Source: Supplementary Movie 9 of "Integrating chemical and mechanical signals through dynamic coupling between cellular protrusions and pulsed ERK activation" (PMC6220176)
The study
The authors image live cultured human and mouse cancer cell lines carrying fluorescent biosensors, to examine how ERK activity in single cells relates to Ras and PI3K signalling and to activity at the cell edge.

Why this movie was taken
It is a single-cell example from a comparison of several cell lines, here SKOV3 (human ovarian cancer); no drug or growth factor addition is stated. Two greyscale views of the same field are stacked. Top: ERKKTR-RFP by epifluorescence, a reporter that moves out of the nucleus into the cytoplasm when ERK is active and back in when it is not. Bottom: PH-AKT-GFP by TIRF, which shows only the part of the cell close to the coverslip; PH-AKT binds PIP3, the product of PI3K, and is recruited to the membrane where PI3K is active. One frame every 180 s, 41 frames; the printed clock (h:min:s) runs from 00:00:00 to 02:00:00. Scale bar 12 µm.

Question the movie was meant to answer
How do the distribution of the ERK reporter, the PH-AKT signal and the cell outline behave over two hours, and is there any relation between them?

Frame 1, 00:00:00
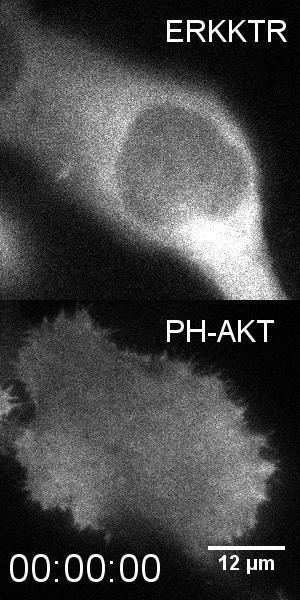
This SKOV3 cell carries two live readouts of linked pathways. Ras can feed both the Raf-MEK-ERK cascade and PI3K, and in other migrating cells PI3K products and Rac-driven actin help push the edge outward, with feedback to Ras. Active ERK phosphorylates ERKKTR and shifts it toward nuclear export, so the cytoplasm-to-nucleus balance follows kinase activity over minutes. PH-AKT binds PIP3 on the basal membrane. With no stimulus stated, the movie asks whether spontaneous changes in ERK, PIP3 and edge shape go together.

At the start, ERK appears at least partly active: the nucleus is dimmer than the surrounding cytoplasm but far from empty, although cytoplasm above and below it adds to the nuclear signal in epifluorescence. The very bright cytoplasm beside the nucleus is probably a thicker part of the cell, not a local ERK hotspot, since the reporter is read by its nuclear balance.

PH-AKT is spread fairly evenly over the adherent footprint, only modestly brighter toward parts of the margin, so no strong PIP3 patch stands out. The edge bears short spikes all round, which could be small protrusions or retraction fibres; one frame cannot tell whether it is advancing.

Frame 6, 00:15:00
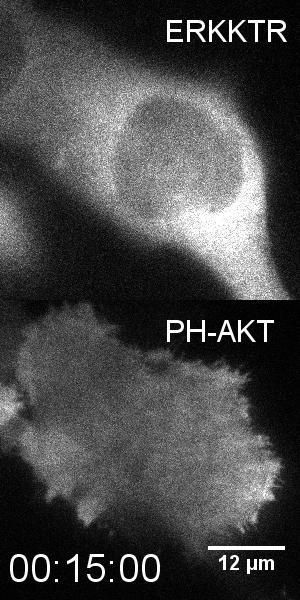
The cell remodels its edge locally while its ERK output stays nearly steady. The shoulder creeps outward by 2-3 µm and the spiky lobe below it by about 1 µm, while the opposite lower margin pulls in by about 3 µm overall, leaving short protruding remnants. That withdrawal is not smooth: at about 00:09 the opposite margin brightens for PH-AKT and pushes back out by about a micrometre as a smooth sheet, then collapses by 00:15. Its short life suggests a small burst of PI3K-supported protrusion that failed to hold, probably for lack of lasting adhesion.

PH-AKT then becomes less uniform in favour of the spiky lobe, where it brightens clearly by 00:15, indicating local PIP3 enrichment that could support Rac-driven actin assembly. However, the shoulder advances farther with little enrichment, and a remnant on the withdrawing margin is also bright, so PIP3 and protrusion are not cleanly matched; folded membrane or closer contact with the coverslip may contribute.

ERKKTR remains lower in the nucleus than around it, with no clear shift either way. The bright cytoplasm beside the nucleus softens and spreads along the nuclear rim as the nucleus shifts about a micrometre toward the shoulder side, probably because cell thickness redistributes. Small edge changes therefore occur without a detectable ERK pulse.

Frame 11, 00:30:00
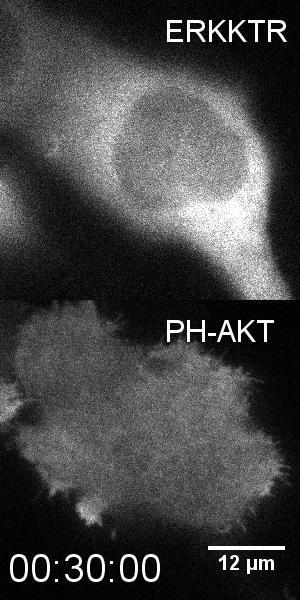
The cell keeps turning over its edge without a sustained PIP3 front or a visible ERK pulse. PH-AKT enrichment along the spiky lobe stays strong to 00:18, weakens unevenly through 00:27, and by 00:30 leaves that margin only slightly brighter than the rest of the footprint. The lobe's tip gives back about a micrometre as the signal falls, though a few spikes still reach out, while the upper shoulder gains up to a micrometre with little enrichment. Modest protrusion there therefore does not need a strong PIP3 patch; at the lobe PI3K input may have fallen, or lipid phosphatases such as PTEN may have caught up.

The lower margin withdraws by about 2 µm and the opposite margin by another 2-3 µm, stranding one corner as a compact tip. That tip first shrinks to about 00:21, then brightens for PH-AKT from 00:24 and broadens slightly outward by 00:30. Growth together with brightening suggests a small new PI3K-supported protrusion, though bunched membrane or close adhesion could add to the signal.

The nucleus shifts another micrometre toward the spreading shoulder, but ERKKTR stays depleted from it to a similar degree, so ERK activity looks roughly steady.

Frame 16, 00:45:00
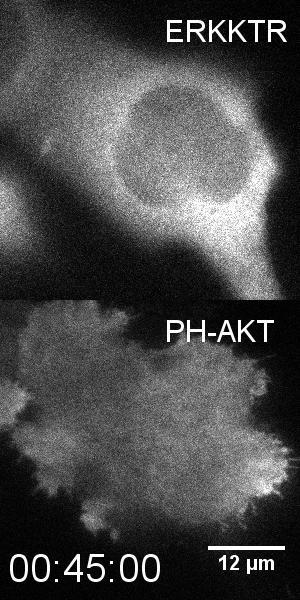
The cell rebuilds a PIP3-rich patch on the spiky lobe that had dimmed by 00:30, showing that its PI3K signalling is local and recurrent. PH-AKT rises there from about 00:36, is concentrated in bright spots at the rim by 00:39, then spreads a few micrometres inward by 00:45. The lobe's tip advances by 1-2 µm, mostly after 00:39, so extension here follows the patch. Tighter adhesion or ruffling could add to the TIRF signal, but the repeated rise at this site together with outward movement favours real lipid signalling.

The opposite margin has its own brief episode first: by 00:36 the compact tip and the margin beside it are bright and swell outward by one to two micrometres with smooth, rounded edges, then dim and draw back by 00:45. So PIP3 and protrusion also rise and fall together there, just before the lobe becomes dominant. The shoulder advances by 2-3 µm meanwhile, sending out spikes and a small hooked fold, perhaps a ruffle, with no comparable enrichment.

In the ERKKTR view, the cell body bulges toward the active side from about 00:33, but nuclear depletion barely changes. Patches this small may be too little to shift whole-cell ERK, or ERK may respond later.

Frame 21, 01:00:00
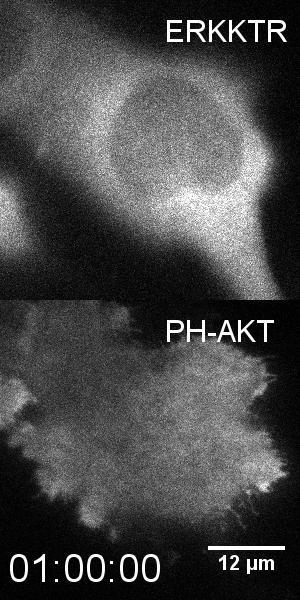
The cell goes through a transient PI3K episode at the lobe: PIP3 builds, the edge extends a little, and both then decline. PH-AKT is strongest around 00:48, filling much of the lobe, but weakens by 00:51 to 00:54. The lobe's tip has already lost about a micrometre by 00:51, nearly in step with the lipid signal, while the flank facing the shoulder gives way more slowly. Protrusion at this site therefore seems to need continued PI3K input, with no lag that three-minute sampling can resolve. By 01:00 mainly a small bright cluster remains at the lobe's lower corner, possibly a residual PIP3 site or bunched membrane.

The adjoining lower margin withdraws by 1-2 µm, leaving thin branched strands that are probably retraction fibres still attached to the substrate. The shoulder's hooked fold is filled in by 00:54, becoming part of its smooth margin, and that edge later sends out new spikes without a comparable patch. The opposite margin, still dim, starts to creep outward again after about 00:54.

The nucleus drifts about two micrometres away from the lobe, yet ERKKTR stays similarly depleted from it. No delayed ERK pulse has followed the patch so far. That does not make the two independent: ERK may be held steady by the summed input of several edge sites, so that one patch adds little.

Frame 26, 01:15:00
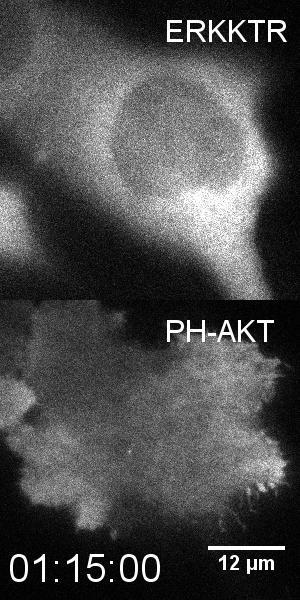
The cell reactivates PI3K at the spiky lobe while a second protrusive zone opens on the opposite side of the footprint. At the lobe PH-AKT recovers from about 01:06, concentrates at the tip by 01:12 and then spreads slightly, with net advance of a micrometre at most. This recurrence fits a locally excitable PI3K-actin circuit. The bright stubs along its withdrawing lower edge are more likely bunched membrane at retraction fibres.

On the far lower side, a ragged, dim margin becomes a broad, smoother lamella, gaining roughly 2-3 µm, mostly after 01:06, as PH-AKT brightens across it. Branched actin probably drives this sheet-like spreading, with PIP3 supporting it, though tighter basal contact could also raise the signal, and a neighbouring cell may own part of this margin. The shoulder again extends a micrometre or two, now with a slight, diffuse rise in PH-AKT rather than a compact patch.

ERKKTR stays similarly depleted from the nucleus; brighter cytoplasm beneath it probably reflects thickness. With three edge regions extending in overlapping turns, ERK shows no pulse, which would fit a steady output fed by protrusions that never all stop.

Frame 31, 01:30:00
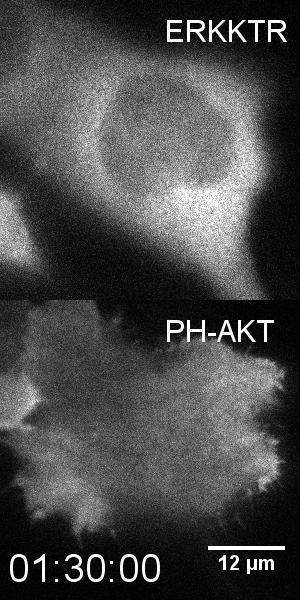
The cell ends this round of PI3K activity at the spiky lobe while PIP3 builds at the shoulder. PH-AKT at the lobe fades after about 01:18 to a compact cluster at its lower corner, which brightens again around 01:27 without any advance. The lobe's tip has pulled back 1-2 µm by 01:30, so that cluster could be bunched membrane. The shoulder, enriched slightly and diffusely so far, becomes distinctly brighter at its tip from about 01:27 and gains up to another micrometre.

The opposite lamella stops rather than collapsing. It creeps another one to two micrometres outward, until about 01:24 to 01:27, and PH-AKT across it is highest near 01:18. The signal then weakens while the smooth margin turns into notches and spikes, most obviously by 01:30, with little net loss of ground. Falling PIP3 probably ends broad actin assembly there, leaving adhesions to hold the edge while membrane between them sags inward; looser basal contact would also dim TIRF.

The nucleus drifts one to two micrometres away from the lobe side and the bulge there softens, but ERKKTR nuclear depletion changes little. As one site fades another is still active, so the rise and fall of single patches passes without a clear ERK response.

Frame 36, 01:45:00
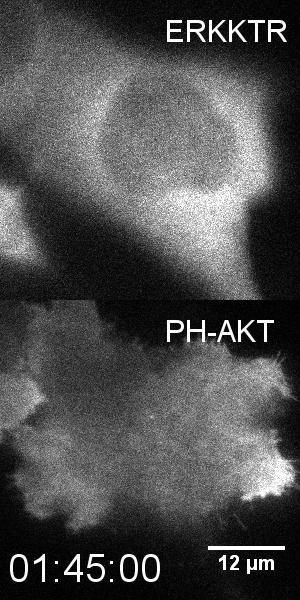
The cell fires its strongest PI3K episode so far at the spiky lobe, and this time protrusion follows clearly. PH-AKT rises from about 01:33 around the compact cluster at the lobe's lower corner and already fills much of the lobe by 01:36. It then concentrates along the rim at 01:39, eases slightly at 01:42 and is bright over several micrometres again by 01:45. The tip advances about 4 µm, nearly all between 01:33 and 01:39, at roughly 0.6 µm per minute, and then holds near the field limit. That cluster, which could have been bunched membrane, was more likely at least partly a residual PIP3 site that seeded this patch. Positive feedback between PIP3, Rac and actin could drive such fast growth, though tighter basal contact may add to the signal.

The shoulder's weak patch eases while its tip extends a pointed process by about 1.5 µm, so protrusion there still does not track PIP3. The opposite lamella stays dim and its margin settles into blunt lobes.

In the ERKKTR view, cytoplasm bulges toward the active lobe while the nucleus stays put, and nuclear depletion barely changes. Even this larger patch has not shifted whole-cell ERK detectably, as expected if ERK is already held active by earlier and neighbouring protrusions.

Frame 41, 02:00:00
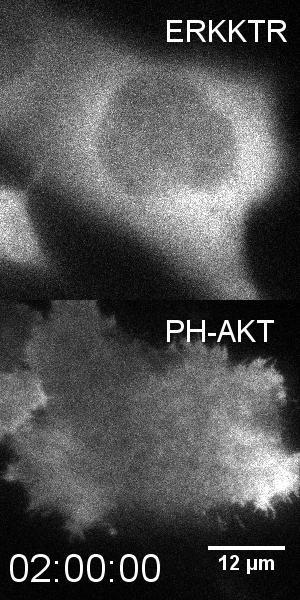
The cell sustains and enlarges the PI3K episode at the spiky lobe instead of ending it. PH-AKT spreads from the rim toward the cell interior, most clearly by 01:57 to 02:00, when enrichment extends several micrometres behind the edge. The lobe holds its tip near the field limit until about 01:54; then its lower side surges outward by 2-4 µm in six minutes, sending out a blunt, bright protrusion with spikes across ground it had given up earlier. The notch between lobe and shoulder also partly fills. This fits PIP3-Rac-actin feedback recruiting adjacent membrane, although broader basal contact could raise the signal too.

The shoulder's pointed process retracts after 01:48, leaving a compact tip and thin strand, probably a retraction fibre. The opposite lower corner brightens and extends briefly around 01:48, then dims and turns spiky.

Cytoplasm bulges another micrometre or so toward the active side, but ERKKTR remains similarly depleted from the nucleus: over two hours the cytoplasm-to-nucleus ratio, averaged around the nucleus, stays between about 1.3 and 1.4. So ERK is active throughout, with no pulse tied to any one PIP3 patch. A steady output under protrusions that overlap in time is what sustained Ras input would give, though this one cell cannot prove the link and a response after 02:00 cannot be excluded.

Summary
This SKOV3 cell protrudes somewhere along its edge almost continuously under shifting PI3K signalling, while its whole-cell ERK activity stays sustained. ERKKTR is depleted from the nucleus throughout: the cytoplasm-to-nucleus ratio, averaged around the nucleus, stays near 1.3 to 1.4 from 00:00 to 02:00. Out-of-focus cytoplasm dilutes that ratio, so it shows steadiness better than level. PH-AKT starts nearly even, then rises repeatedly at one spiky lobe: around 00:15 to 00:18, 00:45 to 00:48, near 01:12, and most strongly from 01:33 to the end. Early patches bring one to two micrometres of advance at most, then fade with partial retraction; the last drives the tip out about 4 µm, mostly within six minutes, and later widens the lobe. The opposite margin brightens and bulges briefly at 00:09 and 00:36, having lost several micrometres by 00:45, then spreads back until about 01:24 and turns ragged as PH-AKT fades, without losing much ground. The shoulder gains most overall, about 8 µm, usually without a compact patch. The nucleus moves about 5 µm toward the upper margin. In epithelial cancer cells a loop of Ras, PI3K, actin and focal adhesion kinase generates protrusions, and Ras activation there drives ERK (PMC11988430). That loop probably acts here, though actin and Ras were not imaged.

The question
PIP3 and protrusion are related at the lobe, where the tip moves out as PH-AKT rises and back as it falls, but not around the whole edge: the shoulder advances without matching PIP3 changes. ERK shows no pulse with any single patch. That is not evidence of independence, because some part of the edge gains ground in nearly every three-minute interval, so ERK may be held on by overlapping protrusions. The companion recordings support this. In SKOV3 cells given a PI3K inhibitor, PH-AKT drops to about 40% in the first frame with drug, ERKKTR fills the nucleus over the next minutes and protrusion is lost. With a MEK inhibitor, ERKKTR re-enters the nucleus within about 15 minutes but the edge keeps protruding. Sustained ERK thus depends on PI3K, while protrusion does not need ERK; the present cell, unperturbed, can only be consistent with that. Shifts that large would have been obvious here; small local or brief ERK changes could be missed.

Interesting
PIP3 episodes recur at the same lobe every 20 to 30 minutes or so. This could mean an excitable PI3K-actin circuit with a local memory, perhaps in adhesions. I am fairly sure of the recurrence but not of any rhythm. Longer, faster imaging with a membrane control and an adhesion marker, with PI3K inhibition, would test it.

A neighbouring cell, whose tip is brighter for PH-AKT, advances about 5 µm against this cell's margin by 02:00. Contact might redirect PI3K activity toward the free lobe. The advance is clear; the influence is speculative. Compare isolated and paired cells, labelled differently to settle their borders.

A thick cytoplasmic arm seen with ERKKTR below the nucleus has little matching TIRF signal, so it probably rises off the coverslip, perhaps over unlabelled material or another cell. I am moderately confident. Edge activity there would be invisible in TIRF; confocal stacks with a membrane dye would reveal it.

